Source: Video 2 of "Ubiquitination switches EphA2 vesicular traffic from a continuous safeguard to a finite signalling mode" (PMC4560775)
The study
The authors use live imaging of fluorescently tagged EphA2, a receptor tyrosine kinase, in cultured cells to compare how the receptor is trafficked and how active it is with and without its ligand ephrinA1.

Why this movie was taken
It follows a point mutant, Y813F, in which the tyrosine in the predicted docking sequence for the ubiquitin ligase c-Cbl is replaced by phenylalanine. A companion movie shows the normal receptor. A Cos-7 cell expresses Y813F-EphA2-mCitrine and mCherry-Rab5; Rab5 marks early endosomes. Left: EphA2 mutant, inverted grey (dark = more signal). Middle: Rab5, inverted grey. Right: overlay, EphA2 green, Rab5 magenta, overlap white. Confocal time-lapse. Pre-clustered ephrinA1-Fc (2 μg/ml) was added immediately after the first frame, so only that frame is before ligand. One frame every 40 s, 100 frames; printed clock (min:s) runs 00:00 to 66:00. No scale bar is given.

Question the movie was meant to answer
Where is the mutant receptor in the cell over time after ligand is added, and how does its distribution relate to that of Rab5?

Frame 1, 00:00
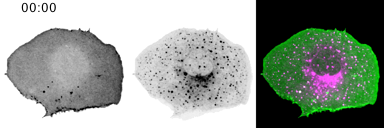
EphA2 is a receptor tyrosine kinase that sits in the plasma membrane and binds ephrinA1, normally displayed on neighbouring cells. Pre-clustered ephrinA1-Fc mimics that contact by gathering receptors, which then phosphorylate one another on tyrosines. For many receptor kinases, activation recruits c-Cbl, whose ubiquitin tag helps sort the internalised receptor from Rab5-positive early endosomes toward lysosomes instead of back to the surface. Y813F removes the tyrosine predicted to dock c-Cbl, so the experiment asks whether liganded mutant receptor still enters Rab5 endosomes, and whether it stays there, moves on or returns to the surface.

Before ligand, the mutant reaches the surface and mostly resides there: EphA2 is spread smoothly over the cell and strongest along its margin, where membrane is seen edge-on and folds into small protrusions. Only a few EphA2 puncta lie inside, mainly in the lower cytoplasm; some coincide with Rab5 and others do not, probably reflecting low ligand-independent uptake. Rab5 already marks hundreds of small endosomes throughout the cytoplasm and a dense cluster beside the nucleus, probably around the microtubule-organising centre. EphA2 is not concentrated in that cluster, so the early endosomes are in place but carry little detectable receptor. One frame cannot exclude rapid cycling through them.

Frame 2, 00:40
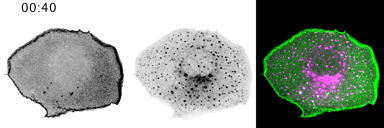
Within 40 s of ligand addition the mutant EphA2 is already redistributing in the plasma membrane, so losing Y813 does not prevent this early surface response. EphA2 along almost the whole margin changes from a thin line to a thick, intense band, with a paler strip just inside it in places. New synthesis could not act this fast. Clustered ephrinA1-Fc is probably gathering receptor already at the surface, while the edge ruffles or folds and stacks membrane in the optical path. Along the upper right margin the band lies slightly inside the outermost edge, which fits a fold. A small focus shift could add to the thickening. The sheet between nucleus and right margin also looks more mottled, possibly from small receptor clusters, though this is close to the noise.

Uptake is not yet evident: the few EphA2 puncta inside have not multiplied, and Rab5 keeps its scattered endosomes and juxtanuclear cluster without gaining visible receptor. The outline barely moves, so the cell has not yet retracted appreciably.

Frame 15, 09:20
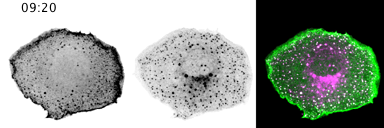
The cell is now internalising the mutant EphA2 into Rab5-positive early endosomes, so entry does not need Y813. The receptor over the cell body turns grainy by about 03:20, probably as ligand-bound clusters and small endocytic carriers form. A few Rab5 endosomes carry EphA2 by about 05:20, and their number climbs steeply from 06:40 to 09:20. Some lie just inside the margin, but many are scattered through the sheet between margin and nucleus, so receptor is probably taken up over much of the cell surface and not mainly at the bright edge. Rab5 puncta were already abundant, so much of this overlap probably comes from receptor-laden vesicles fusing with existing endosomes, although more small Rab5 puncta now also lie near the margin.

The juxtanuclear Rab5 cluster, by contrast, contains little EphA2, which fits cargo caught before much has reached the cell centre. Plenty of receptor remains at the margin, now a broad, ragged, folded band. The left edge has begun to draw in while the concave lower left margin pushes outward, so the cell is changing shape more than shrinking. Whether the receptor will be degraded or recycled cannot be told yet.

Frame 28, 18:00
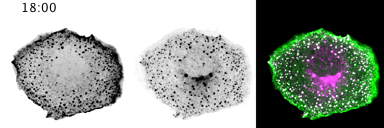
The mutant EphA2 is moving from the plasma membrane into early endosomes faster than it leaves them. EphA2 puncta multiply and brighten throughout, and by 18:00 most Rab5 endosomes outside the juxtanuclear cluster carry receptor. Meanwhile, the diffuse EphA2 signal between puncta fades over the cell body, as expected if surface receptor is being drawn into vesicles; bleaching alone would not brighten the puncta. Several peripheral Rab5 endosomes also look larger or brighter, probably because incoming vesicles fuse with them and endosomes fuse with one another.

The juxtanuclear Rab5 cluster still gains little EphA2, and the looser Rab5 signal around it thins, so some of its endosomes may have dispersed. Almost 18 min after ligand addition, then, the receptor remains mainly in early endosomes outside the cluster. Removing Y813 has not blocked this accumulation, but the overlap cannot show whether some receptor is already recycling. The margin keeps a strong, ragged EphA2 band. The left edge goes on drawing in at a steady pace, carrying its receptor band with it and leaving a pointed corner behind, while the other edges nearly hold; retraction is therefore local.

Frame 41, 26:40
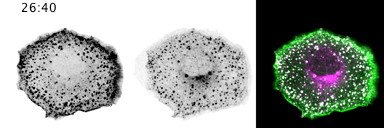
The mutant EphA2 is still building up in early endosomes, with no sign yet of the pool emptying. Its puncta become larger and more intense, and most still coincide with Rab5, consistent with endosomes maturing by continued delivery of receptor and fusion with one another. Loaded endosomes now come closer to the nucleus, but the juxtanuclear Rab5 cluster remains poor in receptor. That cluster weakens slightly, while peripheral Rab5 puncta persist; dispersal of some endosomes or a focus shift could explain this. A few EphA2 puncta lack obvious Rab5, too few to show a move to later compartments.

The left edge continues its steady retraction, and its pointed corner, which had lagged behind, collapses between about 20:40 and 25:20. The edge has then moved in by nearly a tenth of the cell's width since ligand was added, and it stops there. Ligand-activated EphA2 can drive Rho-dependent contraction in other cells (PMC5739775), so signalling may be causing this, but ordinary edge dynamics are possible. Along the right and upper right, the receptor band keeps its intensity but lies further from the outermost edge, which grows pale. The strong band means uptake is incomplete, or that receptor is being returned there.

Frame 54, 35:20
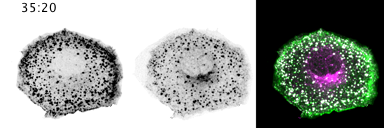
The mutant EphA2 is now draining from the cell edge while the receptor-rich zone behind it moves inward. The continuous, strong band along the upper and left margin thins and breaks up, mostly after about 30:40, while receptor puncta just inside it become larger, denser and more intense. Opposite changes in neighbouring compartments are hard to explain by bleaching and suggest net internalisation, with any recycling too slow to refill these margins. Part of the change is displacement: the band at the right and upper right slides inward, leaving paler membrane in front of it. Receptor and Rab5 puncta drift inward too, so surface clusters and endosomes are probably carried together by inward flow of the cell cortex or by motors. The right margin keeps more receptor, so depletion is uneven.

Most puncta still coincide with Rab5, so at 35 min much of the receptor remains in early endosomes; the minority without obvious Rab5 does not clearly expand. Loaded endosomes crowd closer to the upper and left sides of the nucleus, yet the juxtanuclear Rab5 cluster persists and still holds little EphA2. The outline now hardly moves, so the earlier left-edge retraction has not developed into sustained contraction.

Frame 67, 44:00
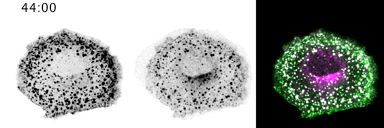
The right margin, the main surface reserve at 35:20, is now losing its strong mutant EphA2 band, by inward displacement as well as endocytosis. The band slides further from the outermost edge and thins into patches and puncta, gradually through about 40:00 and most obviously along the upper right by 44:00. More of it overlaps Rab5 as it does so, suggesting that surface clusters are being taken into early endosomes while both are carried inward. The same sequence seen earlier on the upper and left sides has therefore reached this edge later, and depletion there is still incomplete. The upper left corner draws in between about 35:20 and 39:20 and small notches appear at the upper right, but the cell as a whole does not contract.

Most larger EphA2 puncta still carry Rab5, so early endosomes remain the main internal store 44 min after ligand. EphA2-rich spots with little Rab5 are more noticeable near the upper and right edges; they may be surface clusters or newly formed carriers, though recycling vesicles are possible. From about 39:20 more small receptor puncta border or overlie the juxtanuclear Rab5 cluster, but most of its Rab5 still lacks matching receptor, giving no sign of bulk transfer to the cell centre.

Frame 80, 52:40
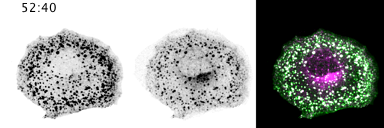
The cell is still clearing mutant EphA2 from its outer margin, and the receptor reaching the juxtanuclear region becomes easier to see. The right margin, patchy at 44:00, loses its remaining strong band and is left with a pale rim. The receptor has not simply vanished from this side: a dense belt of puncta persists behind the rim and has moved inward by about a twentieth of the cell's width since 35:20, with Rab5 endosomes shifting in the same direction. Because the cell outline barely changes, inward movement of clusters and endosomes, together with uptake, explains the pale rim better than retraction of the edge. The thin receptor line along the lower margin also fades.

The receptor puncta that border or overlie the juxtanuclear Rab5 cluster grow brighter, and by 52:40 some form a faint curved patch there. This suggests that some loaded endosomes have moved inward, probably along microtubules, although overlap in depth is possible. The transfer is small: most of the cluster's Rab5 signal still lacks matching receptor.

Most large EphA2 puncta remain Rab5-positive nearly 53 min after ligand, so early endosomes still hold a major pool. Smaller Rab5-poor puncta persist toward the edges; whether they are surface clusters, incoming carriers or recycling vesicles cannot be told.

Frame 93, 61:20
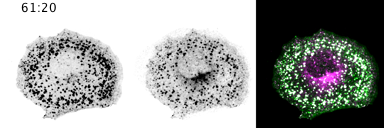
The cell is approaching a steady distribution of mutant EphA2: most of the detectable receptor stays in early endosomes, and large puncta remain Rab5-positive an hour after ligand. Clearing of the margin slows but has not ended. The strong marginal band does not return, and along the right and upper right the loaded endosomes continue their inward drift, leaving a wider receptor-poor rim, with fewer puncta close to the right edge, while the outline stays still. Some of these endosomes are probably also fusing with one another.

The faint receptor patch beside the nucleus persists, with at most a slight gain, and the dense Rab5 cluster there remains largely receptor-poor. The inward transfer noted at 52:40 has therefore not become bulk transport. Rab5-poor puncta do not visibly take over, giving no sign of wholesale maturation into late endosomes. Long retention or balanced uptake and recycling could both maintain this pattern. Without the normal receptor for comparison, it cannot be attributed to losing Y813.

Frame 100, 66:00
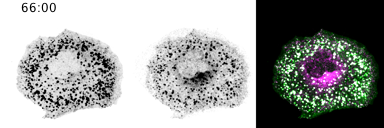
The cell still holds most of its detectable mutant EphA2 in Rab5-positive early endosomes at 66 min, with only slow rearrangement at the edge. Along the right and upper right, the crowded receptor-rich, Rab5-poor signal gradually thins into separate puncta, many of them Rab5-positive, and the pale rim widens slightly. The last surface clusters or incoming carriers are probably joining early endosomes there, while endosomes continue to drift inward. The outline holds, so retraction of the edge does not explain this.

The juxtanuclear Rab5 cluster remains receptor-poor. Its faint EphA2 patch persists without a clear further rise, so no bulk transfer to the cell centre has developed.

Over the hour, then, the mutant moved from the surface into early endosomes and neither visibly emptied from them nor refilled the margin. The cell's total visible EphA2 signal does fall by about a third, mainly from the margin and the diffuse surface pool while the puncta stay bright; bleaching, clipping of the brightest puncta and slow degradation cannot be separated here. Slow exit from early endosomes, or exit balanced by re-uptake, would fit; a late-endosome marker and the normal receptor are needed to tell what Y813 contributes.

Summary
EphA2 waits at the cell surface for ephrin; once clustered by ligand, it can be internalised into Rab5 early endosomes, where receptor is sorted for return to the surface or toward lysosomes. Before ligand, the Y813F mutant lay mostly in the plasma membrane, with few internal puncta, although Rab5 endosomes were abundant. Within 40 s of ligand, its marginal signal thickened, probably through clustering and membrane folding. Receptor-bearing Rab5 endosomes appeared by about 05:20, through the sheet between margin and nucleus as well as near the edge, and multiplied to 09:20. By 18:00 most Rab5 endosomes outside the juxtanuclear cluster carried receptor, and these puncta then grew larger and brighter, probably by continued delivery and fusion. The left edge drew in steadily from the start by nearly a tenth of the cell's width and stopped at about 26 min. The upper and left margins lost their strong receptor band after about 30:40, and the right margin mostly between 40:00 and 52:40, as the receptor-rich zone and its Rab5 endosomes also drifted inward behind a nearly still outline. To 66:00, the receptor persisted largely in Rab5-positive endosomes, closer to the nucleus but mostly outside the juxtanuclear Rab5 cluster, where only small puncta arrived from about 39:20.

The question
The mutant moves from the plasma membrane into Rab5 endosomes outside the juxtanuclear cluster and is still largely there at 66 min. The movie shows this distribution clearly for one cell: little overlap at 00:00, scattered overlap at 09:20, extensive overlap at 35:20, and persistence to 66:00, when about four-fifths of receptor puncta coincide with Rab5. Some receptor puncta lack obvious Rab5, and most of the juxtanuclear Rab5 cluster lacks obvious receptor.

The movie only partly explains the trafficking. Persistent overlap could mean long retention or continual recycling and re-uptake, and slow degradation could go unnoticed, since total visible receptor falls by about a third. Y813 is not required for entry. In the companion movie the normal receptor largely clears from the margins by about 30 min, and late in that movie only about half of its puncta coincide with Rab5, while they become fewer and many gather near the nuclei. This suggests that Y813 helps receptor leave the surface and early endosomes, but few cells, with different Rab5 patterns, were compared, and a late-endosome marker is missing.

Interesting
The juxtanuclear Rab5 cluster stays receptor-poor while the other Rab5 endosomes fill. It may be a functionally separate pool, or mutant cargo may reach it slowly; overexpressed Rab5 could exaggerate it. I am confident of the pattern, not its cause. Photoactivating receptor in peripheral endosomes and co-imaging endogenous EEA1, Rab11 and Golgi markers would test this.

The margin thickens within 40 s, before visible uptake. Ligand may trigger actin-driven folding as well as receptor clustering. The normal receptor does the same after ligand, whereas cells given pervanadate do not at this time, so a chance focus shift is unlikely and Y813 is probably not needed. A neutral membrane marker with F-actin, in z-stacks and with unclustered Fc as control, would separate folding from clustering.

The right margin loses receptor later than the upper and left margins, and its receptor belt travels inward as it breaks up, together with Rab5 endosomes. Cortical flow, motor transport and local endocytosis may all contribute. The delay and drift are clear here, but one cell cannot show that they are general. Imaging F-actin and clathrin with a membrane marker in many cells, with and without myosin or dynein inhibition, would help.

